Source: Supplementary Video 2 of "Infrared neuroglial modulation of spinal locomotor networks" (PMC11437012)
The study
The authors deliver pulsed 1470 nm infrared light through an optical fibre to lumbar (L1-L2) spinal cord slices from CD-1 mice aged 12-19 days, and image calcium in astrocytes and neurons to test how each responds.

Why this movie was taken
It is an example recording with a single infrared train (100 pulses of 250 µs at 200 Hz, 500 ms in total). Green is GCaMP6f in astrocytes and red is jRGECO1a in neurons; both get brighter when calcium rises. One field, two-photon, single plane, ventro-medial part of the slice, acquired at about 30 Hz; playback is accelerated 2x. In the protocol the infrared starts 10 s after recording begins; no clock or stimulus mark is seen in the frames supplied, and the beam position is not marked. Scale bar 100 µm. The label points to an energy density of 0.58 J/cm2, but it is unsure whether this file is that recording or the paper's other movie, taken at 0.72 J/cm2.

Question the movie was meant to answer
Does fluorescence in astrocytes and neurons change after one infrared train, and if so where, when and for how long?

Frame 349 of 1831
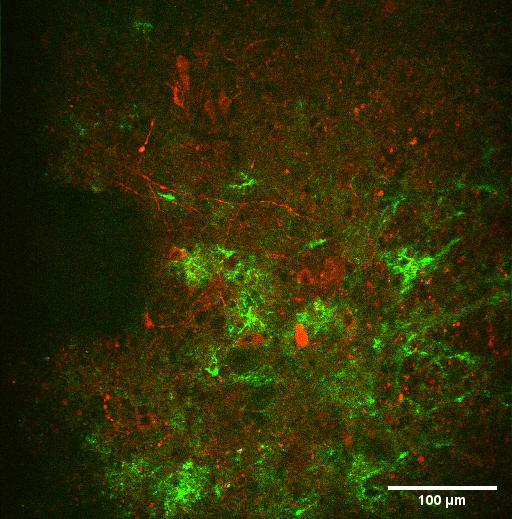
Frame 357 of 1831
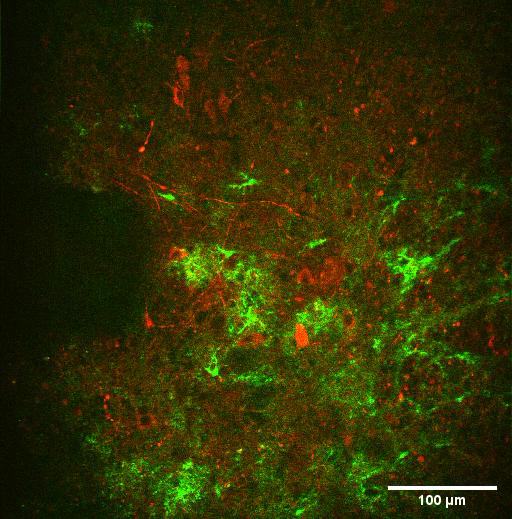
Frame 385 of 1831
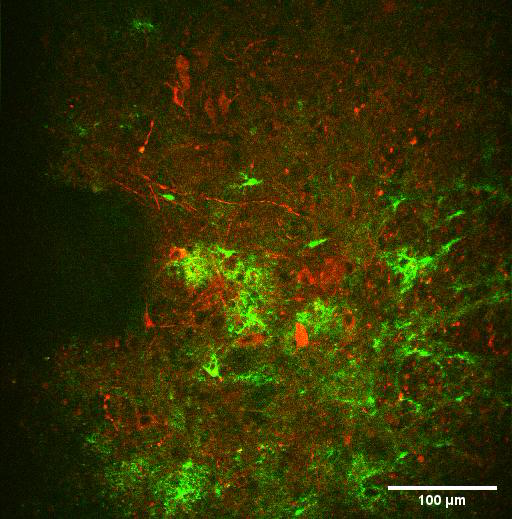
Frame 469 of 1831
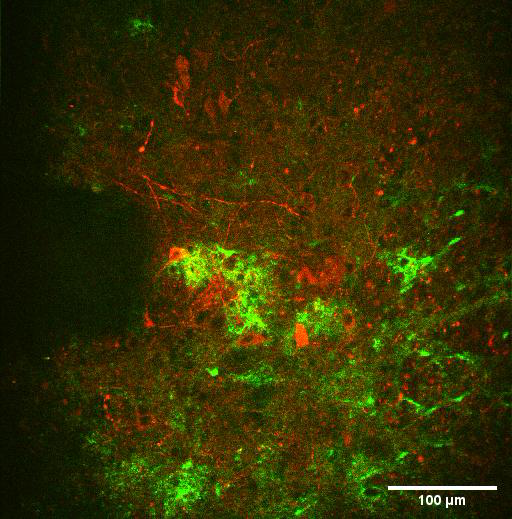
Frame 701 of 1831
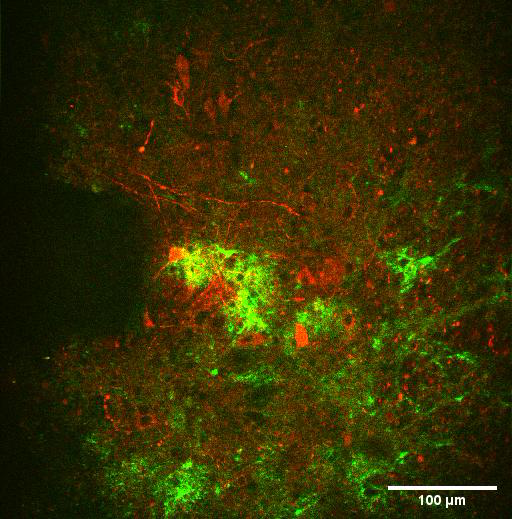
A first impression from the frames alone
Lasting astrocyte loading stops at a sharp, cell-scale boundary that the heat dimming does not predict. Both bushy territories stay bright to the end, while the territory only tens of micrometres away shows no lasting gain. By the notes' measurements, the filled soma next to the spared territory dimmed about as much during the train as neurons near the notch. Heat diffuses smoothly, so a sharp edge suggests a threshold in each cell, such as membrane failure or pump failure. Astrocytes are usually joined by gap junctions, which makes the containment notable; high calcium or acid might have closed the junctions. A steep temperature gradient in depth is the main alternative.

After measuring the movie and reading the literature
Lasting calcium rise looks like a heat spot
In one recording, a strong infrared train left a patch about as wide as the optical fibre's core bright in both the astrocyte and the neuron calcium channels, while an astrocyte area about 90-100 um from its centre kept no rise; a heat-damage spot is the likeliest cause, but the cause was not tested.

The cause cannot be settled here: there is one lesion in one plane, with no thermometer, cell fill, leak stain or coupling test. What can be seen is this. After a train at about frame 305, 2 of 2 bushy astrocyte areas beside the notch brightened to the end (+106%, +173%), while the one adjacent area gained 3.5%. Drift and clipping do not explain it. Dimming is flat across that border, so the reader was right about this stretch of edge.

Three parts of the reading need changing. The filled soma is clipped and dimmed 4%, against 20% in the notch neuron. Dimming does locate the patch over the field as a whole (AUC 0.97), but less well nearby and not robustly to background handling. And the loading is not an astrocyte event alone: the neuronal channel loads in the same patch. An ellipse fitted to red alone holds 83% of the green, and the spared area lies outside it. The patch measures 145 x 87 um, near the 105 um fibre core.

My reading has limits. Red and green edges agree within 5 um in only 5-6 of 18 directions, and green runs further in 1-7. So the zones overlap but a common edge is not shown. A fibre-sized circle at the lesion-excluded dimming centre fits only moderately (IoU 0.59). The right edge is 18-27 um wide and moved outward before halting. One soma outside the patch rose 24% in red.

Of 27 spots that rose outside the patch, 26 did not persist; in the other movie, of the same field, 13 of 13 recovered, and one lies in the spared territory. That territory is therefore weakly responsive, not silent, and its lack of lasting gain is not explained by unresponsiveness alone. The two files look swapped, since Fig. 3a at 0.58 J/cm2 resembles Video 1; this is inferred.

I favour a thresholded heat lesion, roughly fibre-sized (about 0.65). The source already calls the lasting signal thermal damage in cells and neuropil, and cultured neurons link lasting calcium with membrane damage under 1470 nm light. None of the seven figures maps the lesion. A whole-astrocyte switch at the right margin remains possible (0.17), and gap-junction closure is untested. Dye-filled astrocytes with a leak stain, over graded doses and several lesions, would decide.

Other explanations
1. Astrocyte-by-astrocyte threshold as the main cause, about 0.20. For: edges differ by direction, green runs past red on the right, flat dimming there. Against: neurons load in the same patch; the right fall-off is gradual. Needs single-cell fills; untested. Thinner red label or weaker red signal could also make green look wider.
2. Gap junctions closed by calcium or acid as the reason for containment, about 0.07. For: calcium-dependent astrocyte uncoupling is known (PMC10598858); the spared area shows a small response at low dose, so I withdraw the argument that it is silent without injury. Against: red neuropil is contained too; spots 62-251 um away still respond. No coupling test.
3. A less responsive spared cell, about 0.2 as a contributor. For: small gain in both movies and high baseline (128 against 81-91). Against: a spot in it does respond at low dose, and red there is unchanged too.
4. Depth gradient or thermal lens decoupling dimming from local heat: likely contributor, untestable in one plane.
5. Artefact (drift, clipping, bleed-through, smoothing): under 0.03.
Probabilities overlap where rivals are contributors.

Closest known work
Nearest: PMC11437012 (source, opened): same lasting signal called thermal damage. Left as new: only the map of its extent in both channels, and the mismatch with dimming at one margin, in one lesion.
PMC13481085 (opened in part): 1470 nm on cultured neurons, basal calcium correlated with propidium uptake; culture, no tissue edge.
PMC8105372 (opened in part): same train in mouse cortex to 0.70 J/cm2, no damage or baseline rise.
PMC11125280 (opened in part): tilted fibre, illuminated against weakly illuminated neurons, dips in dead mice too; no lesion edge.
PMC10598858 (opened in part): calcium-dependent astrocyte uncoupling that may confine damage; no heat.
PMC9364045 (abstract only): laser lysis of one cell, transients in neighbours.
PMC4011932 (Chernov 2014, histology): not in the open collection, so lesion sizes unchecked.

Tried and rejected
Filled soma as thermometer: clipped. A dimming centre offset to the right in raw fits (x 265-284 against 225): not robust, 230 (95% 200-252) or, lesion excluded, 250 (222-279) after subtraction. Other-movie dimming as heat map: too weak. My first statement that the red and green edges coincide: failed the direction count. My first statement that the spared territory is nearly silent at low dose: failed (spot at 324,320). Following neurites across the edge: no ridge long enough on both sides, a blank. Slow +24% red rise in a soma outside the patch at the notch edge: noted, not pursued; it goes against perfect containment.

